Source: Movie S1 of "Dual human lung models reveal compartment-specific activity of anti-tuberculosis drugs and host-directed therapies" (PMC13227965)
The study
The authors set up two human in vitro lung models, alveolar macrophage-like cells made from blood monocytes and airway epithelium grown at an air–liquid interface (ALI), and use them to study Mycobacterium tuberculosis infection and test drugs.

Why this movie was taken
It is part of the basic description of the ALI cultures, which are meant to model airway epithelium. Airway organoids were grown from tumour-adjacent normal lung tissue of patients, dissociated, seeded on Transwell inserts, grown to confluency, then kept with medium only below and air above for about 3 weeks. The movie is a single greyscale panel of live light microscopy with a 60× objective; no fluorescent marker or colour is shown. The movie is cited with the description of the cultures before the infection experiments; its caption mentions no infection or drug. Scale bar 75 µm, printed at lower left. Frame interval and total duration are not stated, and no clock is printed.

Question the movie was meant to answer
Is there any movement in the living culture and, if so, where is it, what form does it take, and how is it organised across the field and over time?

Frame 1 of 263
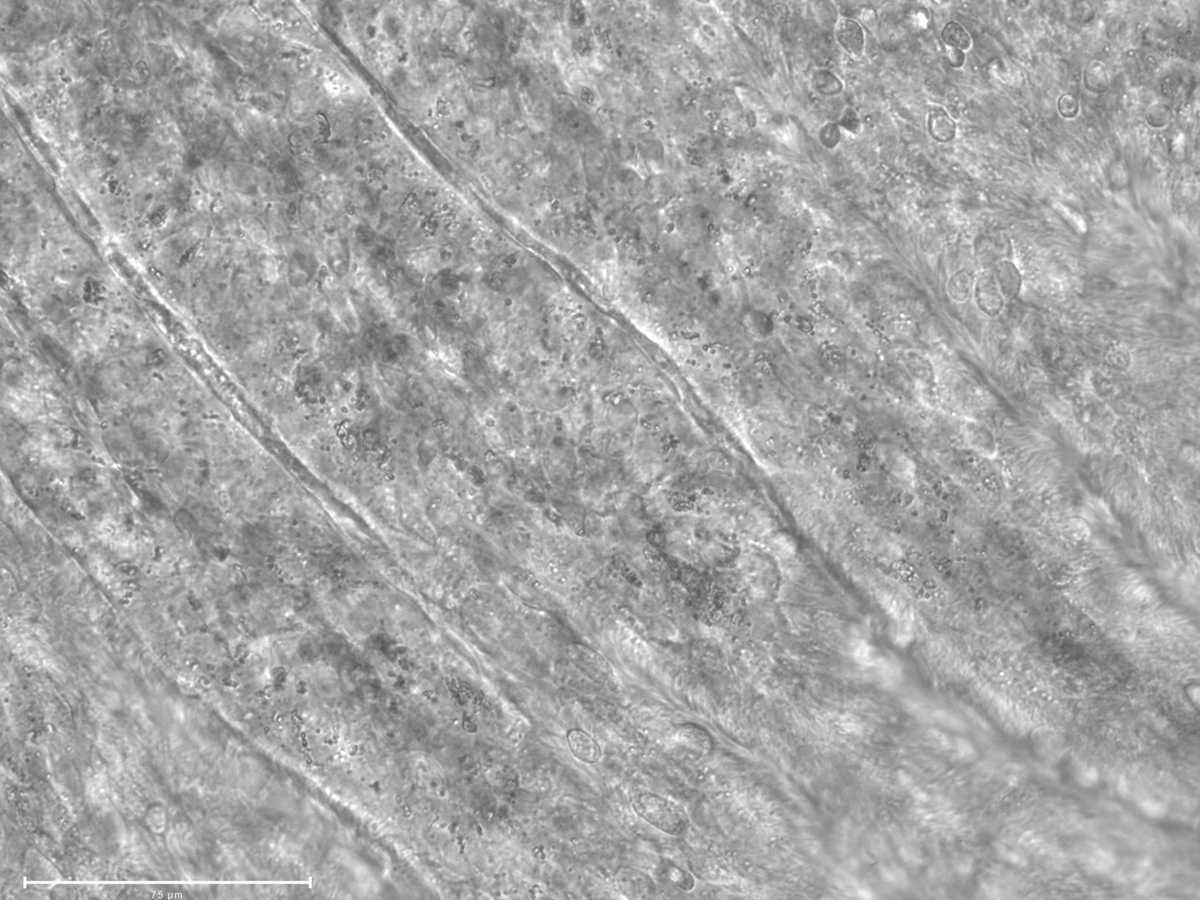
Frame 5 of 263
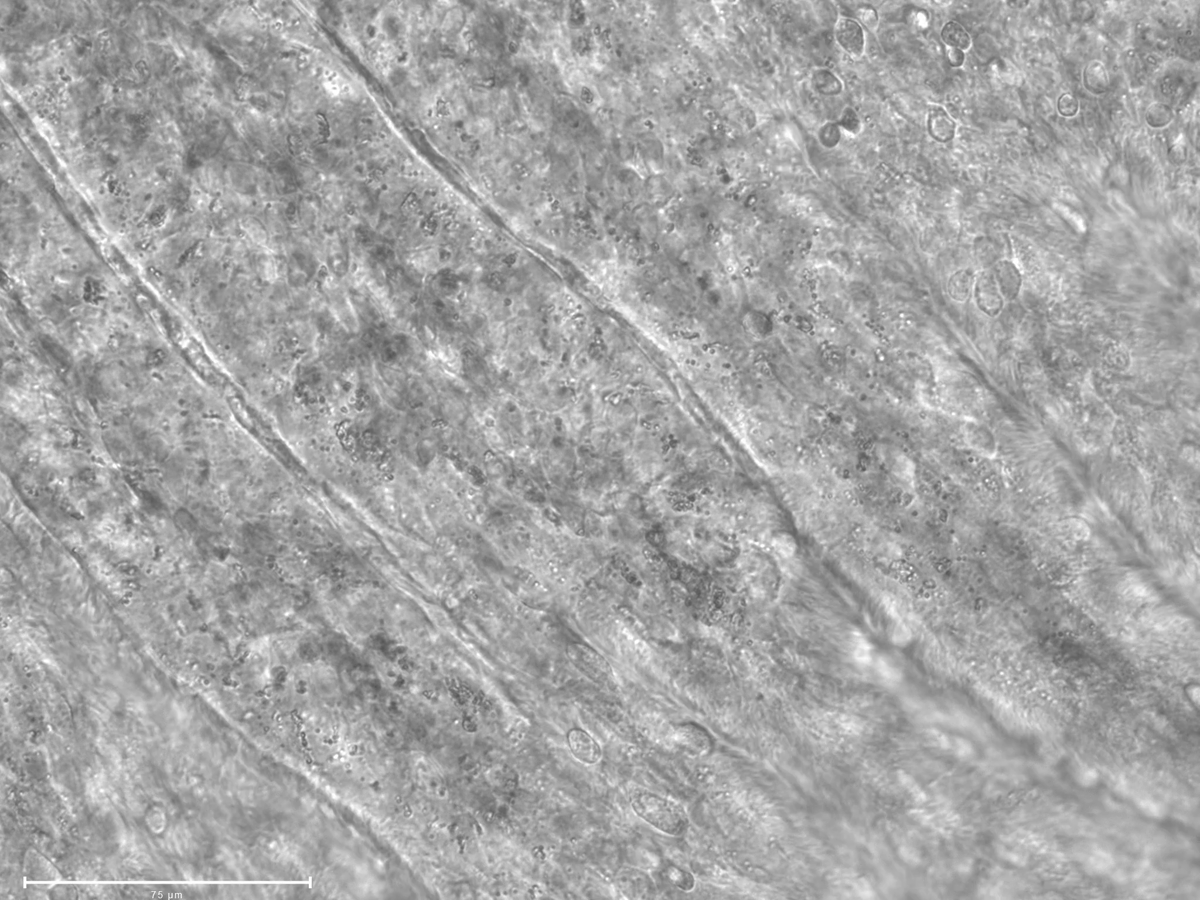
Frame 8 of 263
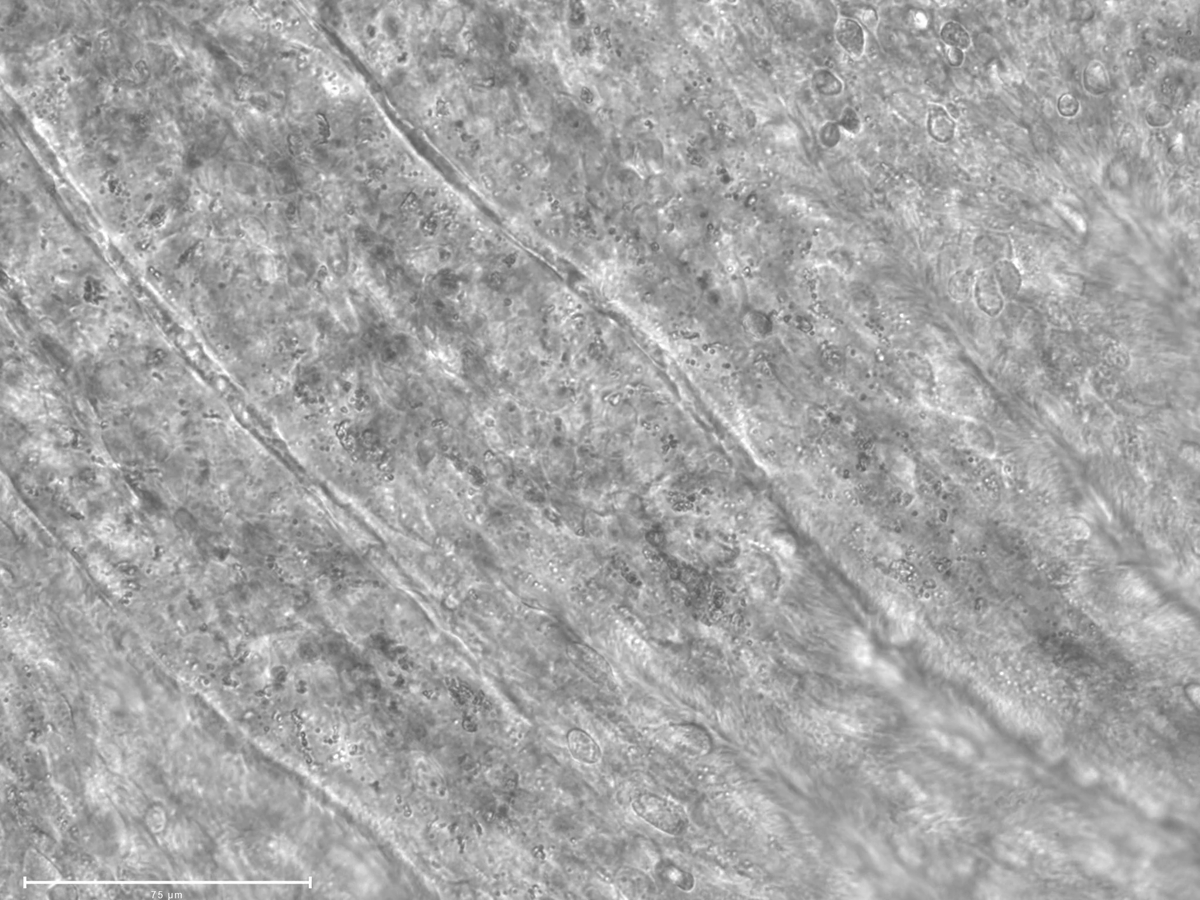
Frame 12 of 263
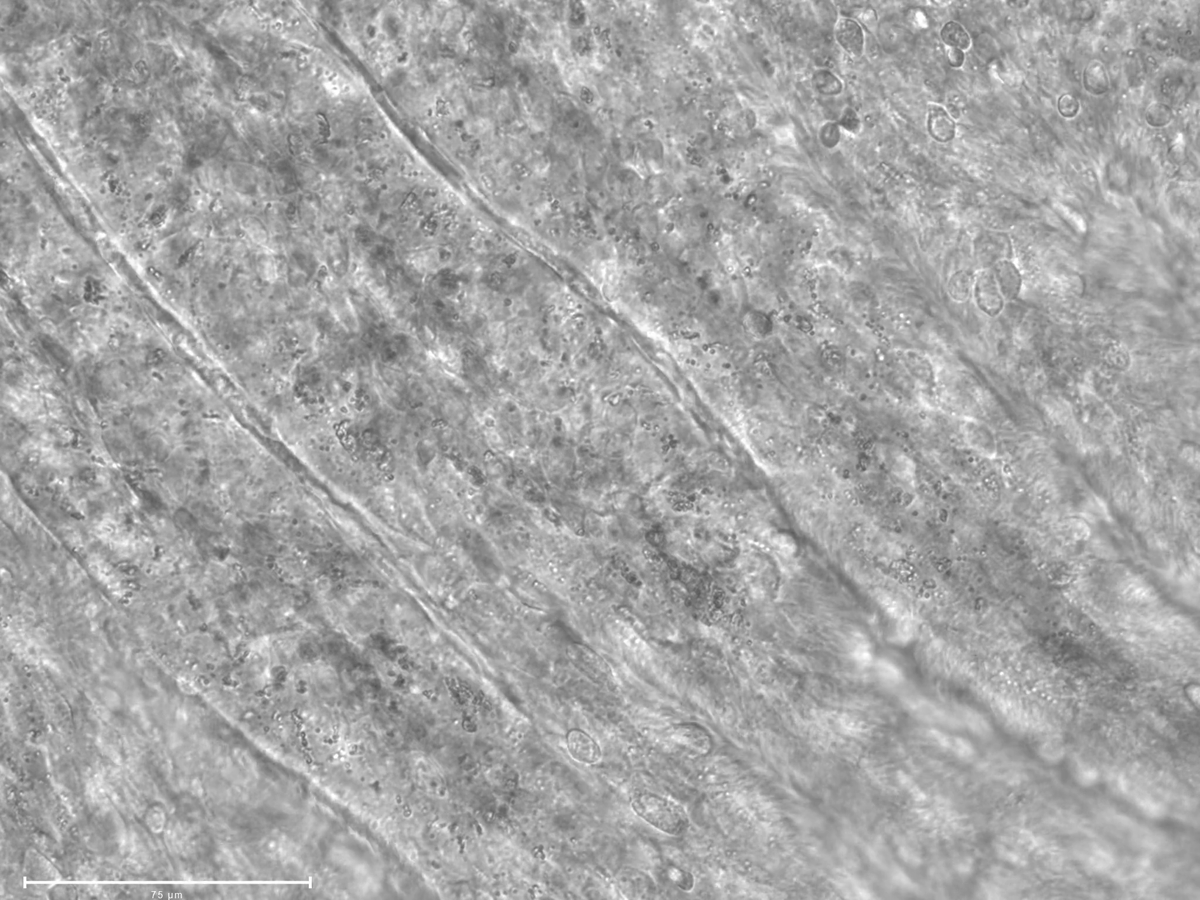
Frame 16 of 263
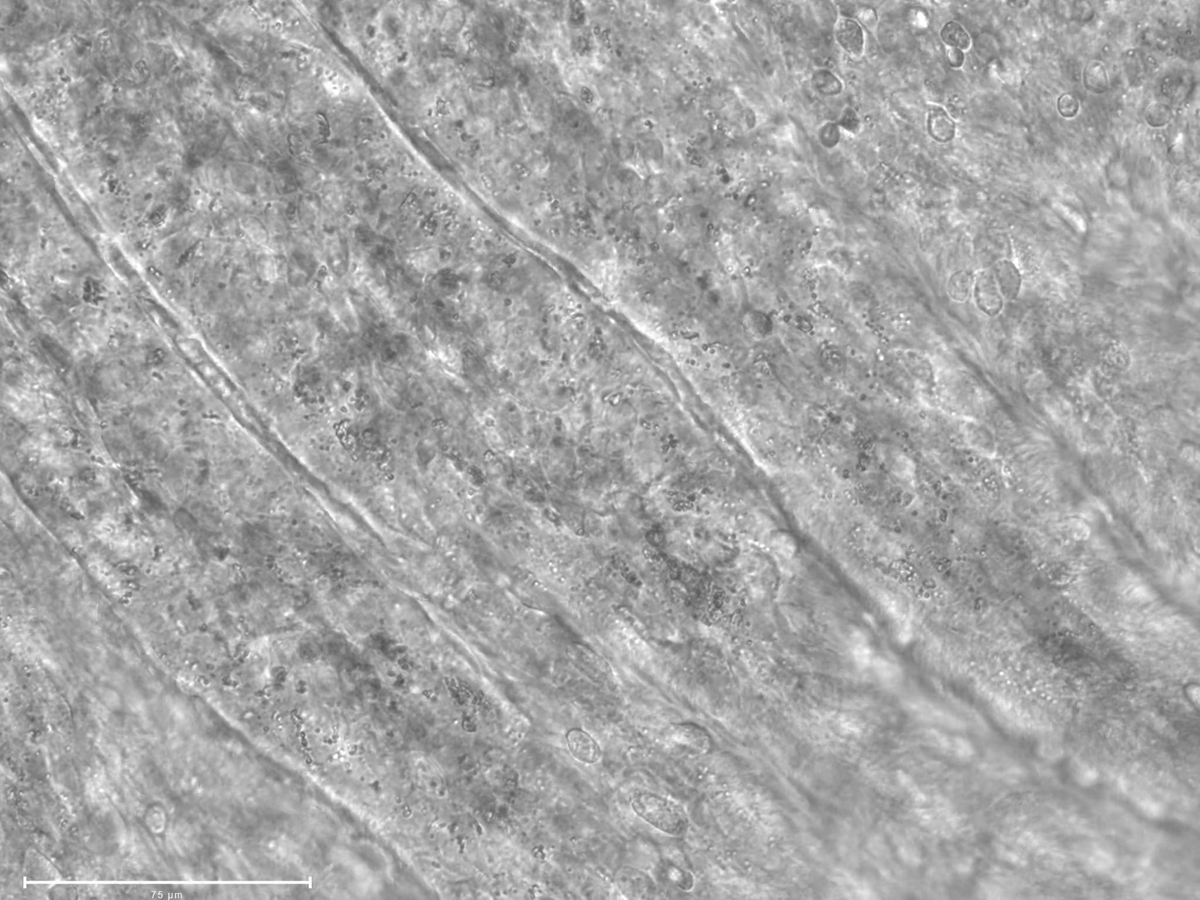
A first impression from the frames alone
Two neighbouring stretches of one furrow carry ciliary-type patterns in opposite directions, away from a common point. My notes record fringe patterns running away from the part nearest the trio in both directions throughout the movie. If rooted cilia make them, two groups of cells a short distance apart have opposed metachronal direction. Opposed stroke polarity or a phase pacemaker at the junction could also produce this. Such a divergence point would stir mucus or split it rather than carry it one way. That could help explain why no particle is seen carried off, and it would affect how long bacteria stay on such a culture. Background sources do not describe it. The absolute direction is uncertain because undersampling would reverse both patterns.

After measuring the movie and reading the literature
No clear two-way split in beating cilia
Beside three rounded cells in a human airway culture, one thin strip of a ciliated fold does show patterns running two ways, but the rest of the fold does not, so this looks like ordinary local variation and not two opposed groups of cells.

The tests that would decide this claim cannot be run here: there is no second movie, frame rate, flow tracer or polarity stain. The tests that could be run mostly went against it, including against my own first explanation.

The movie shows a folded human airway culture with visible beating cilia, near 0.068 cycles per frame, about 14.7 frames per beat, over most active areas. The first reader reported patterns running both ways from the part of a fold nearest three rounded cells. I took these as the touching cells near x 980, y 285 and straightened the fold beside them after removing about 9 px of drift.

One thin strip on the trio side fits: hand-chosen stretches run NW (-0.46) and then SE (+0.62), same-signed in 4 of 4 time blocks, with visible chevrons. The rest of the fold does not fit. With unselected windows, 0 of 7 rows hold a strong, stable diverging pair, against 1 of 21 rows on three other folds and 0 of 7 on a quiet diagonal. Averaged across the fold, all 26 positions from s 30 to 405 run NW. Five pixels from the strip, and on the axis, the stretch beside the trio runs NW. Stills 7-8 frames apart cannot give direction.

Shafts lean from both banks like barbs of a feather, and phase advances mainly across the fold. I therefore expected the reversal to be a projection effect of tilted fringes. An idealised simulation agreed, but the window test did not: 32 of 48 signs predicted, against 31 of 48 by always guessing NW, and 6 of 17 SE windows. Simulation with the measured tilts also failed. Projection may contribute but is not established.

What remains best supported, at about 0.6, is ordinary local variation on folds where NW predominates (39 of 50 strong stable windows on four folds). A caution is that the quiet diagonal also gave 8 strong windows of 35, so these counts cannot separate real patches from texture. Patchy direction is known: airway wave fields keep order for about one wavelength with broad local directions (PMC8827335; PMC13672628).

The source paper says only that beating is continuous and synchronized; Figs 5 and 6 show no direction map. Cause, mucus splitting, particle retention and bacterial residence are untested. Nothing beyond this one strip is left as new.

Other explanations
1. Barber-pole projection: fringes swept across the fold, their tilt setting the apparent along-fold sign. For: |k across| exceeds |k along| in 90% of active pixels (median ratio 4.5); mean tilt on the NE bank runs +15 to -3 degrees; an idealised wave with that change reproduces the sign flip. Against, and decisive for a lower rank: tilt plus crosswise direction predicted the sign in 32 of 48 windows, no better than always guessing NW (31 of 48), and in only 6 of 17 SE windows; within-row permutation p = 0.12. Simulating the three measured tilt profiles failed: for row -24..-18 it gave +0.09, +0.14, +0.73 against observed -0.46, +0.62, -0.31. It did match 16 of 18 windows with strong signals both ways, but few of the strong windows are SE, so a NW guess scores well there too. About 0.25 as the main cause.

2. Two cell groups with truly opposed metachronal direction from a common point (first reader). For: 4 of 4 blocks, chevrons. Against: 0 of 7 unselected rows pass; absent 5 px away, on the axis and on the opposite bank. About 0.1.

3. Phase pacemaker at the junction: phase could not be followed along the fold through low-coherence gaps; no perturbation. About 0.02.

4. Tethered strand vibrating about a point: many separate shafts on both banks. About 0.02.

5. Undersampling: true for stills 7-8 frames apart. Aliasing of the movie itself is not excluded without a frame rate; the natural spread of local frequencies argues against it (inference). It would reverse both directions and not remove the opposition.

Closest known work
PMC8827335 (passages opened), nearest: excised animal tracheae; metachronal field 'rather disordered', correlation lost within about one wavelength, 'broad distribution of propagation directions'. Same: local directions differ within one field. Differs: native tracheae of six species, no fold, no named point.

PMC13672628 (passages opened): human airway ALI cultures; coordination over about one wavelength, and 'wave disorder' defined as variance of local direction. Same culture type; differs: mucus surface by reflection.

PMC9940908 (passages opened): zebrafish nose; phase-gradient maps, synchrony only local, wave directions stable.

PMC5799192 (passages opened): human bronchial cultures; mucus swirls need opposite forces on either side of the centre. Rotation, not a split along a fold.

PMC7242329 (passages opened): model with poorly aligned, swirly and aligned regimes.

Abstracts only: PMC11444503, PMC7468155.

Left as new: only one thin strip on one fold in one movie, not shown to be a divergence point.

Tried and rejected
My first explanation, barber-pole projection, was preferred until tested window by window; it did no better than guessing NW (32 v 31 of 48) and its simulation with measured tilts failed, so it was demoted. Hand-chosen segments were replaced by unselected windows on five paths. An earlier looser count of mixed-sign rows (24-60% on three folds, 32% on the quiet diagonal) was not a clean test. Single-pixel phase arrows were noisy. Axis-only kymographs missed the NE-bank chevrons, so offsets of +-60 px were scanned. Phase relative to one reference could not be unwrapped. Cannot be run here: frame rate, tracer flow, ciliary polarity, a repeat in another movie.

